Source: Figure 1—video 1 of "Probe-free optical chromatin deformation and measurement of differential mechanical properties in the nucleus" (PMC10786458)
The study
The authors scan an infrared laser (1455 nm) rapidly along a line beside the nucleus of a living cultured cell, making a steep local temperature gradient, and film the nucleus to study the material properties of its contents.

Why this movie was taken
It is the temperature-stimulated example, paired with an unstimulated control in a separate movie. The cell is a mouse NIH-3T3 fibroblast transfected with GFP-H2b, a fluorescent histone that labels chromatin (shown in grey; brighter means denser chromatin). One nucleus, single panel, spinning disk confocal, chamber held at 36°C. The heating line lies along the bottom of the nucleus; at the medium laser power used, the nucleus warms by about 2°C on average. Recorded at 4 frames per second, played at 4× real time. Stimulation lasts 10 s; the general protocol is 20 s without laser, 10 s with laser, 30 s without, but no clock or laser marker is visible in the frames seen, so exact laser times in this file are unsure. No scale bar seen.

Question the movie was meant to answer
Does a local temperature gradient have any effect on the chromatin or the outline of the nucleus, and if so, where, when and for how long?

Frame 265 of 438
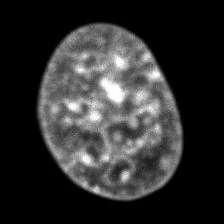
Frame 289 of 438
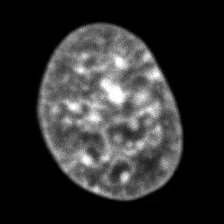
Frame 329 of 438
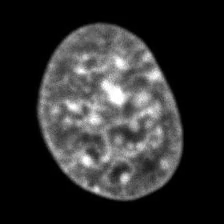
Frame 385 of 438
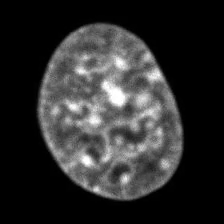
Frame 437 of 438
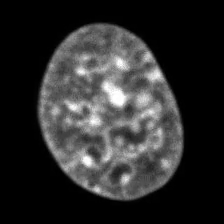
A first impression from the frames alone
A thin chromatin strand links the lowest chromocentre to the envelope after recovery. Seen: from about frame 324, and most clearly in frames 349-385, a fine line runs from below the lowest chromocentre straight to the lower rim. It persists to the end. I cannot make it out clearly in frames 1-149, and during heating only short inward ticks mark the rim near this place. Inference: chromatin pulled between the advancing nucleolus and the anchored rim may have been drawn into an aligned or compacted fibre, or a tether that already existed may have been left standing out once the loose chromatin around it moved. This would be a small structural memory in an otherwise largely reversible response. A fold of the nuclear envelope, or a strand drifting into focus, would look the same.

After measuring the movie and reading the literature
Chromatin strand was already there before heating
A thin line of chromatin joining a dense spot to the nuclear edge looks new after local heating, but averaging the frames shows a fainter version in the same place beforehand; why it stands out more afterwards is not settled, and it is seen in one nucleus only.

The first reader saw, in one heated nucleus, a fine line from the lowest chromocentre to the envelope after recovery, and asked whether heating had made it. What cannot be tested comes first: there is no z-stack and no lamin label, so a small focus shift or an envelope fold cannot be separated from a chromatin link.

The line is real late in the movie. It is not new. A ridge sits at the same place in 3 of 3 pre-heating averages. It was fainter, especially at its middle (ridge strength 5-6 before, about 9-10 late), so I cannot show that it was one continuous strand. During heating its base stayed at the rim while its upper part faded as the chromocentre moved inward, then returned.

Its contrast did rise, 1.59-fold in ridge strength after bleaching correction. Is that more than ordinary change? In the unheated control 1 of 52 ridges gained 1.48-fold or more, with a maximum of 1.77; in the far half of the heated nucleus the maximum was 1.25 of 16. In the heated half, 2 of 7 sites gained at least 1.4-fold, one of them the strand. So the gain is in the tail, not outside it, and the site was picked after the event. Other heated movies gave 1 of 9, 0 of 10 and 0 of 28 such sites, with no comparable new strand.

The cause is less clear than I first wrote. I proposed that the heated edge was still short of chromatin. Near the rim that failed as a general account: late/early density along the bottom was mostly near or above 1, with low patches. Beside the strand, the left flank fell 11%, the right only 2%, and the ridge rose 2%. A local failure of the neighbouring chromatin to return as before is my best account (about 0.5); a focus or positional change is close behind (about 0.3). The narrower base and the brighter upper part count against a pure background effect.

The paper reports incomplete recovery. Its Fig 3e also shows radial chromatin fibres between a heterochromatin cluster and the border, stretched up to 15% and returning. That is the nearest known result, in inverted nuclei. It does not mention this line. What is left is a contrast change at one site in one nucleus. The new-strand reading is not supported; a small lasting change in an existing link stays possible at about 5%.

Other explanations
(1) Slight shift of focus, tilt or chromatin rearrangement, about 0.3. For: unstimulated control ridges change up to 1.77x; the chromocentre ended ~0.7 px nearer the rim; outline ~0.5-0.7 px lower; patchy rather than pole-wide density change. Against: far half of the same nucleus max 1.25x of 16, and the timing follows recovery. Needs z-stacks. (2) Heating drew or compacted the link further, about 0.08. For: x1.59, narrower base, ridge +2%, upper peak +5 grey levels, heated-half median 1.25x against 1.01 in control. Against: ridge pre-exists, gain under the control maximum, chosen post hoc, 0 of 3 other heated movies. (3) Envelope fold, about 0.1, a question of what the ridge is and so overlapping the others. For: radial, meets the rim. Against: no sharp notch, outline sharpness 1.00 to ~1.11-1.17. Needs a lamin label. (4) Compression artefact, <0.05: stable over many distinct images.

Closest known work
Nearest, opened: PMC10786458 Fig 3e. Same: histone-labelled fibres joining heterochromatin to the border, stretched by the heat gradient and returning. Differs: Casz1-inverted nuclei, fibres visible from the start, 5 s pulse, no lasting change claimed. Left as new: only that one ordinary nucleus has a comparable ridge whose contrast was ~1.6x higher afterwards. PMC4490570 (passages): chromatin-envelope tethering stiffens fission yeast nuclei; no strand imaging in the passages read. PMC12359041 (passages): simulations of tethered heterochromatin; no local heating. PMC9243388 (abstract opening only): nuclear folds and invaginations, relevant to the fold rival.

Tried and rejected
New strand after heating: rejected. General residual depletion at the rim: rejected, and already doubtful from the depth rings, bottom 0.98-0.99 against top 0.98-0.99 at 4-14 px. Earlier statement that both flanks fell ~13%: holds for uncorrected flank minima near the rim, but in a fixed, bleach-corrected window only the left fell clearly. Sharp envelope cusp: sub-pixel and broad. Narrowing from averaging: width was also measured in single images. First null, on another setting and without bleach correction: control max 1.80x, far half 1.14x. Fig 5 video 1 looked saturated because of my display range; the channel used is not (0.13% of pixels at or above 250). Ridge tests allow only small motion, so a strand elsewhere that moved could be missed.

